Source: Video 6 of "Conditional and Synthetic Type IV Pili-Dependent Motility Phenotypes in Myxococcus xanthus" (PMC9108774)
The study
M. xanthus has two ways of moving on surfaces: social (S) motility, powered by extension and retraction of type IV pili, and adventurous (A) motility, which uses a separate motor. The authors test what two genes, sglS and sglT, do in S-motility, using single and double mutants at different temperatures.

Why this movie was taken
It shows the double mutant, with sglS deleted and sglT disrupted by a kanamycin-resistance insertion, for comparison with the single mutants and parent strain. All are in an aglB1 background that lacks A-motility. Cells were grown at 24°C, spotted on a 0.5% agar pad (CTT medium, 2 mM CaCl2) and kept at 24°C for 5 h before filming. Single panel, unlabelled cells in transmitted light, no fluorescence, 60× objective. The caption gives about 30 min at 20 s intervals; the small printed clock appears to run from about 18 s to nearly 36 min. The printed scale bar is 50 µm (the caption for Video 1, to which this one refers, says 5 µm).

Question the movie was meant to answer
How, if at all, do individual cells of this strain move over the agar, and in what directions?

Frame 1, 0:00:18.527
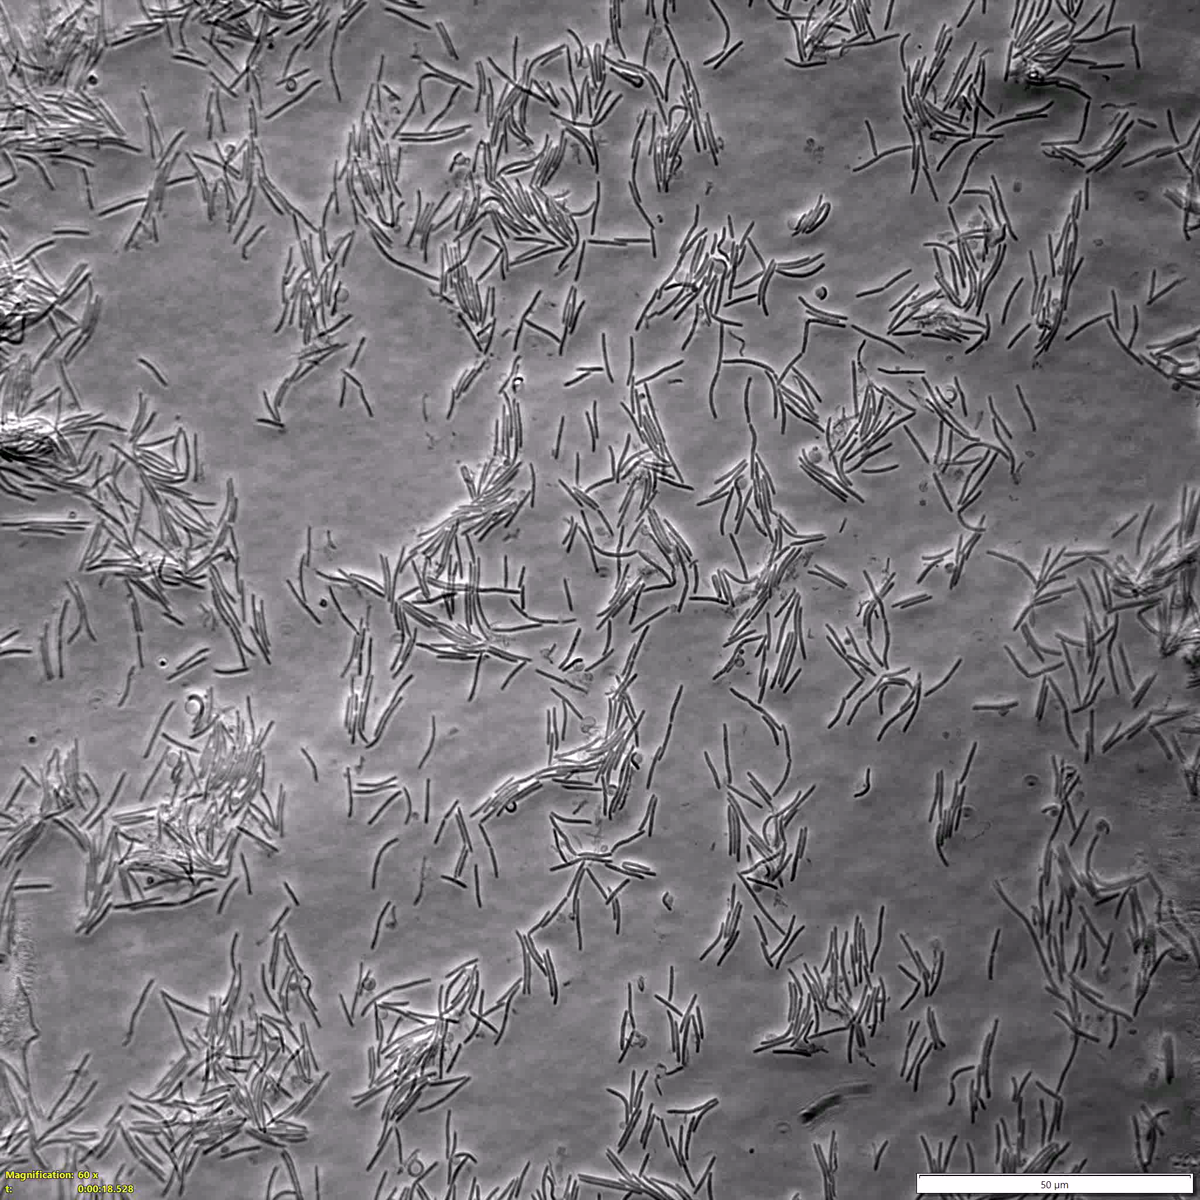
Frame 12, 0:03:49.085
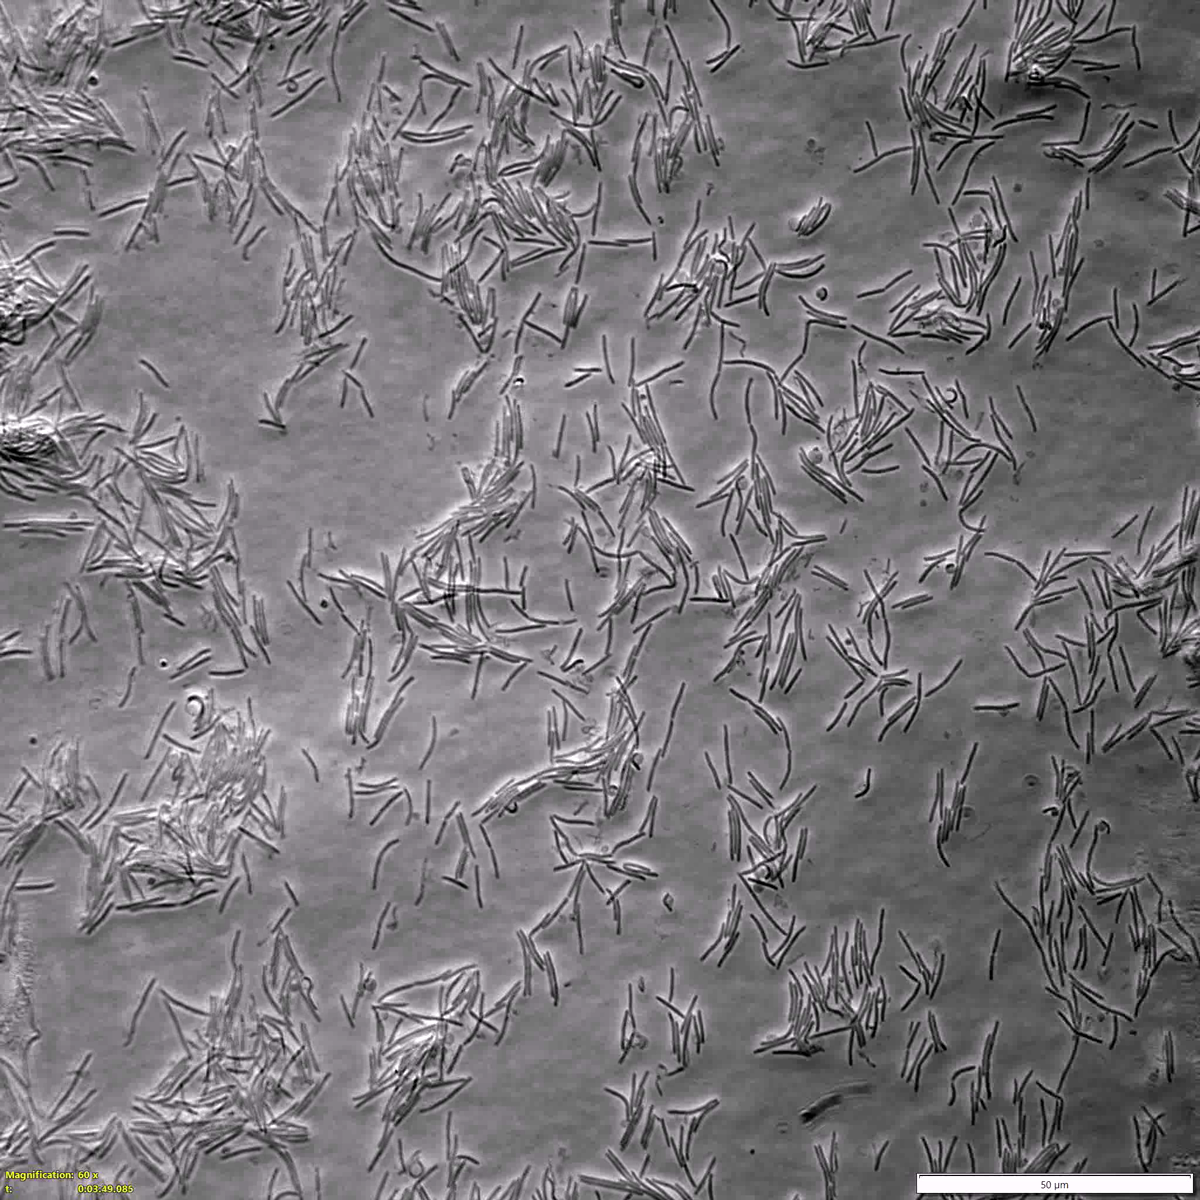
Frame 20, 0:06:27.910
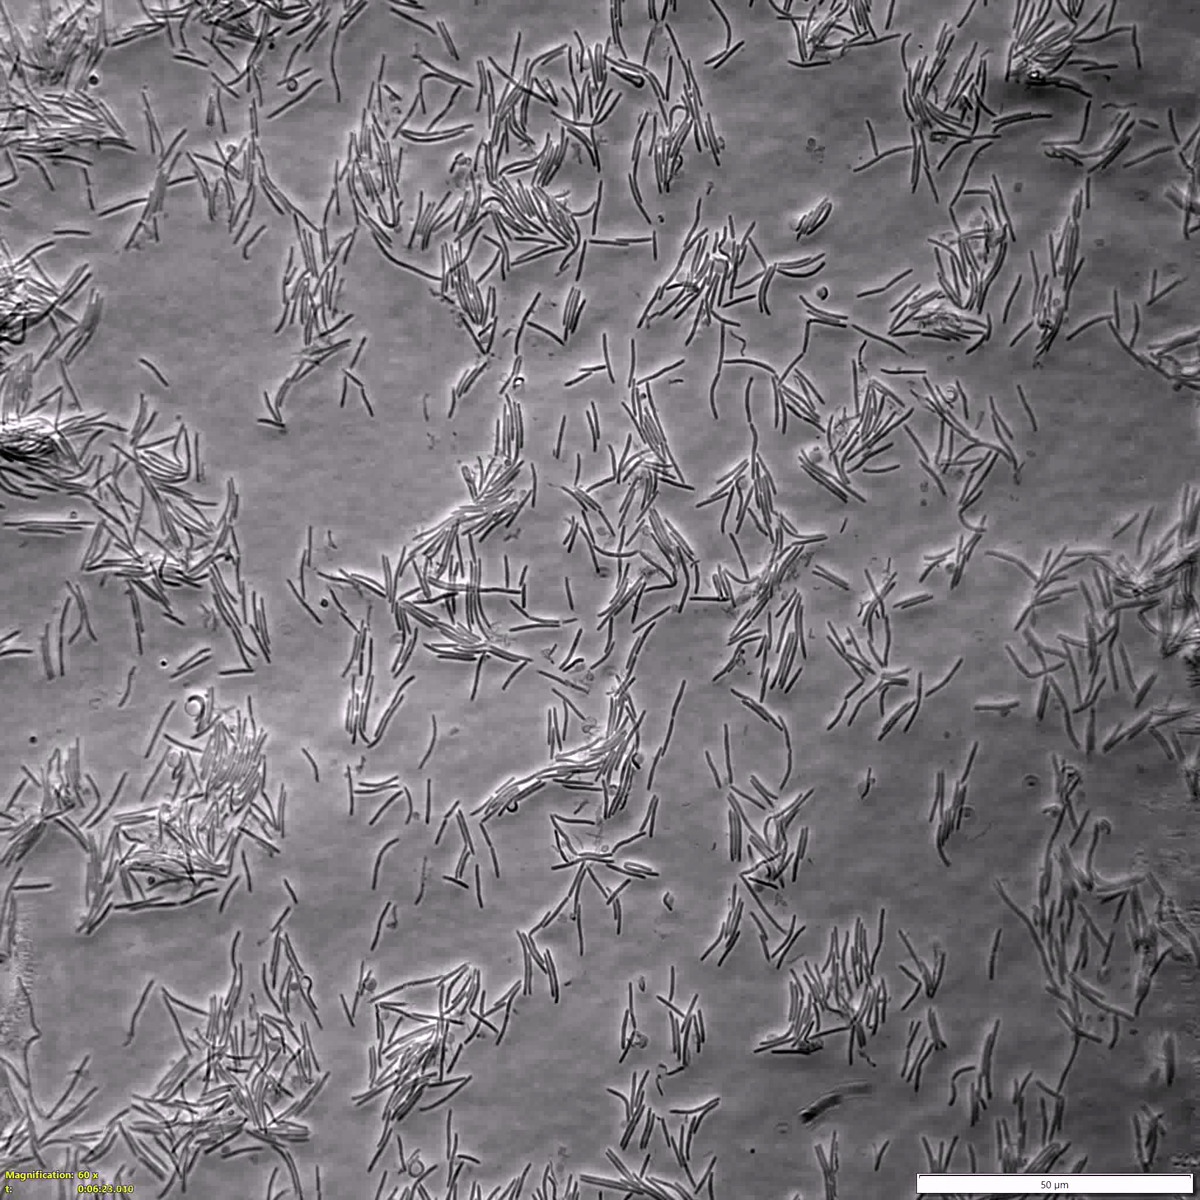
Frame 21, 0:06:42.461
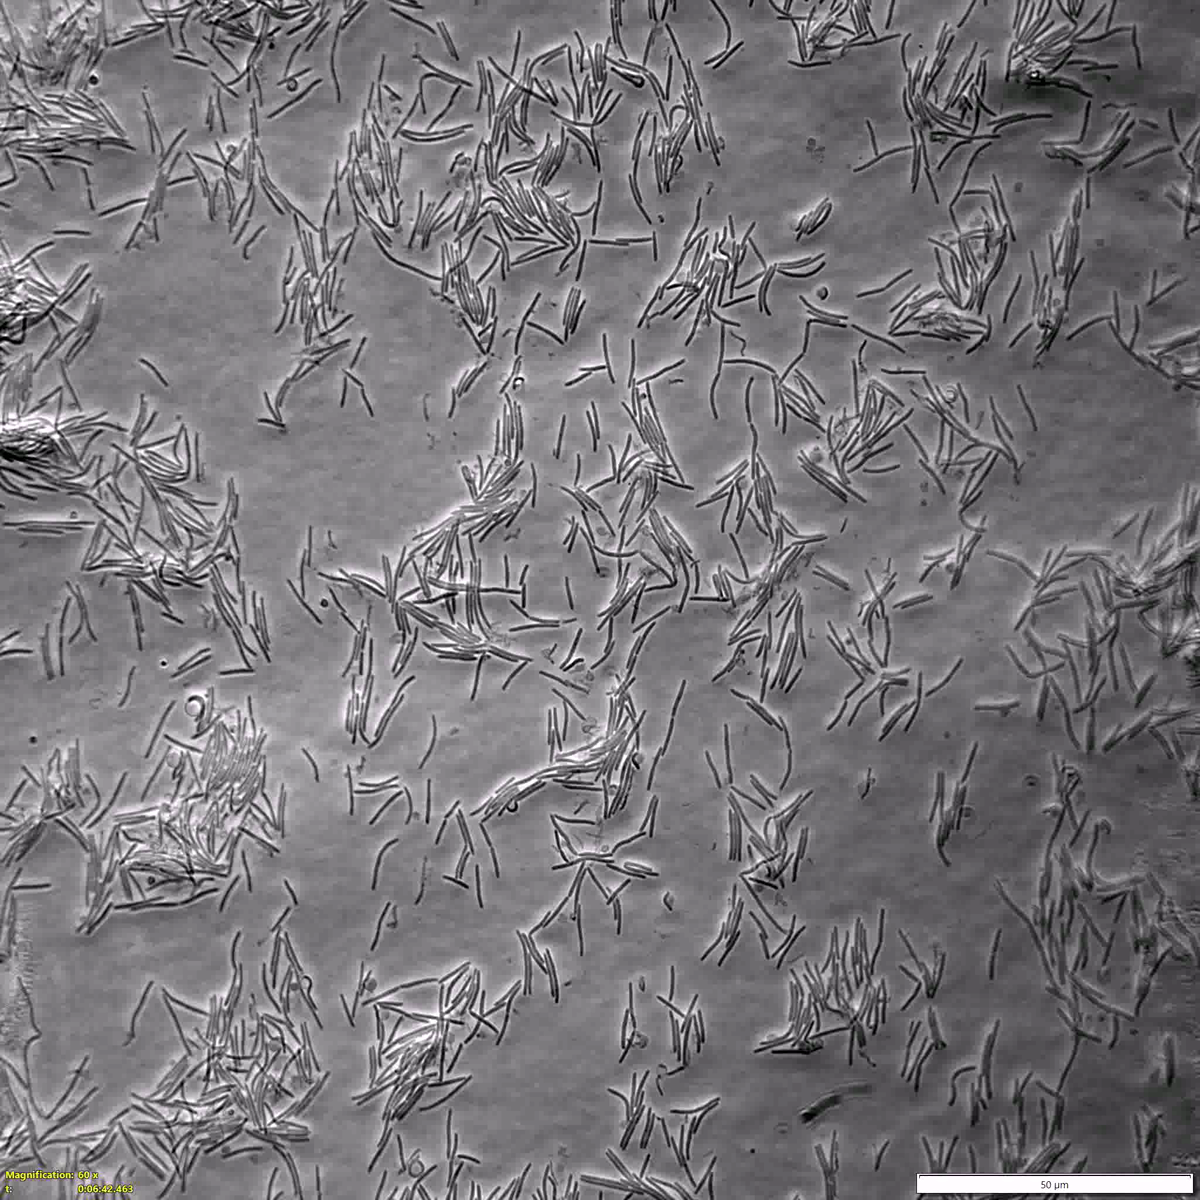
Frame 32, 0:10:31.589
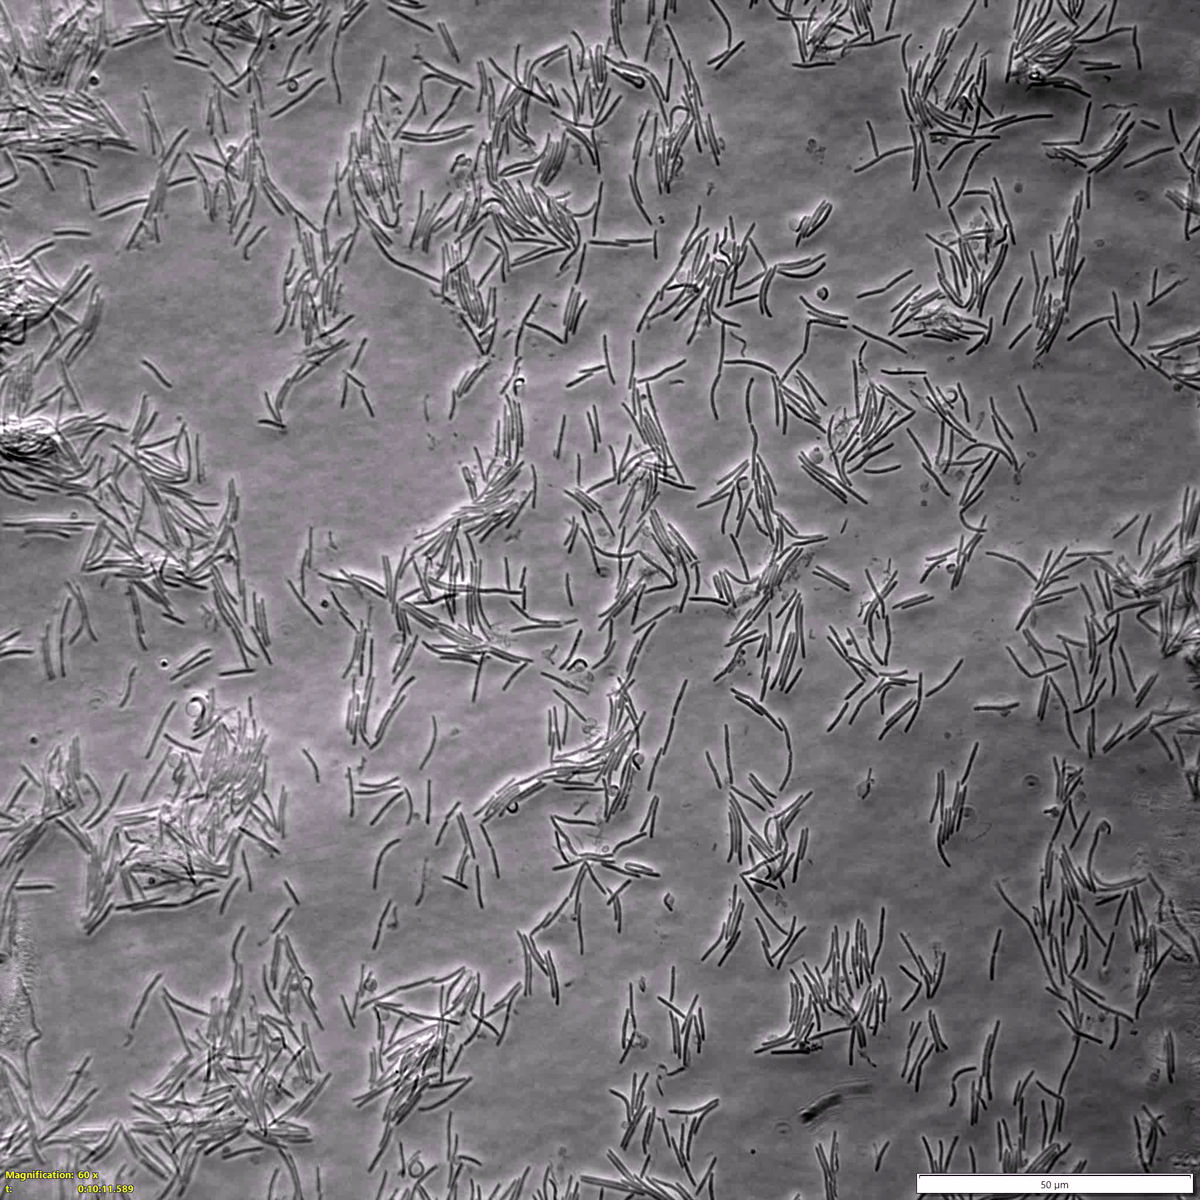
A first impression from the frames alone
The same few cells stay active for the whole movie and keep turning back within about one body length, as if they had a home range. Seen: these rods slide along their long axis by roughly 4-6 µm and return, several times in nearly 36 minutes, while genetically identical cells a few micrometres away stay fixed. The movers do not appear to be a random sample redrawn each minute. Known: pilus-driven cells can reverse by switching the active pole, and pilU mutants are reported to make rare moves with negligible net displacement. Inference: two different mechanisms could explain the bounded motion. Pull may be weak and non-persistent, or a competent cell may be restrained by an elastic tether of polymer, an attached pilus or a membrane tube that brings it home. Persistent activity in a few cells also hints at a long-lived cell state, such as a remnant pilus machine, or at local loss of adhesion.

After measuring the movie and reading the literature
A few bacteria shuttle without needing a leash
In a nearly immobile double mutant of a soil bacterium, at least two cells slide back and forth by about one cell length for over half an hour, activity recurs at some of the same places while other cells start and stop, and the short range needs no leash beyond frequent reversals.

What cannot be tested here comes first: there is no pilus deletion, pilus label or polymer label, so the motor and the cause of turning are inferred. Not every cell was tracked.

This double mutant lacks A-motility by genotype and is nearly stalled in S-motility. The first reader said the same few cells stay active and turn back within about a body length.

Bounded shuttling is confirmed in 2 of the 3 named rods. The chain rod, 5.8 µm long, covers 7.6 µm with 10 turns in about 36 min; the rod above the top group covers 6.5 µm with 11-15 turns, depending on threshold. The third rod was not tracked cleanly. Twenty-one isolated rods tracked as a noise floor never exceed 1.1 µm.

"The same cells" is half right. Of 48 active patches, 26 were already active one 9-min epoch before, 5 of 11 three epochs before, against about 4% by chance; a second threshold gives 30/70 and 6/13 against 7-8%. About half are therefore new, and individual rods start or stop mid-movie. Patches are places, so a lasting cell state and a permissive spot cannot be told apart. In the single sglS mutant at 33°C recurrence is present but decays, from 89/204 to 16/91 against 15% and 7% by chance.

The "home range" needs no leash. Shuffling each rod's own alternating runs reproduces its range in both cases (P=0.08-0.12), with both at the low end, so weak confinement is not excluded. Speed after a turn does not rise with distance from the mean position in either rod, which speaks against a tether, though the turns are few.

I had favoured contact with a resting neighbour as the limit. The chain rod does keep at least 0.68 of its length beside its neighbours, but only two of five left turns fall at the chain end, and right turns scatter over almost 5 µm. Across the field 1 of 84 active patches touched an isolated rod, against 3.6 expected, which is not significant (P=0.12). Contact stays a suggestion. One island of the sglT mutant also slides within itself.

The source paper already reports that about 5% of cells move, travel short distances and reverse about twice as often as controls, which accounts for the range. A later pilU paper describes about 10% of cells with short-lived movements of minimal net displacement. What is left is modest: activity recurs at the same places for tens of minutes while some cells switch on or off. Tracking every cell, with pilA and pilT deletions, would settle it.

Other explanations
1) Elastic tether (about 0.05). 0 of 2 rods support it: speed after a turn does not rise with distance from the mean position (Spearman -0.02, n=10; -0.03, n=15, or -0.45, P=0.16, n=11). Chain-rod speed is highest mid-range and falls toward both ends (clipped path). Few turns, so weak exclusion.
2) Long-lived cell state versus a permissive spot (0.4 that a lasting cell state contributes). For: recurrence about half at all lags. Against: on/off switching of individual rods, and half of patches new. Cell and site cannot be separated because the movers stay put and patches are not tracked identities.
3) Passive pushing or pulling by neighbours (about 0.1 for these two rods; likely for many small pole movements in groups). Against: chain neighbours stay in place while the rod slides.
4) Drift, focus or codec artefact (<0.02 for these rods): fixed rods stay within about 1 µm. Focus may affect the epoch counts.

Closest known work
Nearest: PMC9108774 (source, opened): same movie; rare movers, short distances, doubled reversal frequency. That explains the bounded range. Left as new: recurrence of activity at the same places with on/off switching, and the shuffle test.
PMC13584747 (opened by passages): ΔpilU A- cells, about 10% move over 30 min, infrequent, short-lived, minimal net displacement. Same class; here two cells shuttle for about 36 min; different gene and temperature.
PMC4731782 (opened by passages): pilus-driven single cells in methylcellulose, upright cells tethered by pili without lateral movement. Different.
PMC3158785, PMC4319316 (not opened, abstracts): pili bind EPS, and EPS on neighbour or surface is proposed to trigger retraction.

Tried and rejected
Elastic tether: no support in 2 rods. Confinement beyond reversal: P=0.006 for the chain rod in a check came from a clipped path; 0.11-0.12 after correction, 0.08-0.12 in the second rod. Contact as the general requirement: 1/84 patches on isolated rods against 3.6 expected, P=0.12, so dropped as a claim. Contact as what sets turns: only 2 of 5 left turns at the chain end. First recurrence count used too low a chance level, replaced in checks. Recurrence decays in Video 2 (44%, 23%, 18%), so it is not shown to be long-lived there. Checks returned no output. Mobile-cell fraction was not recounted; not all cells were tracked.

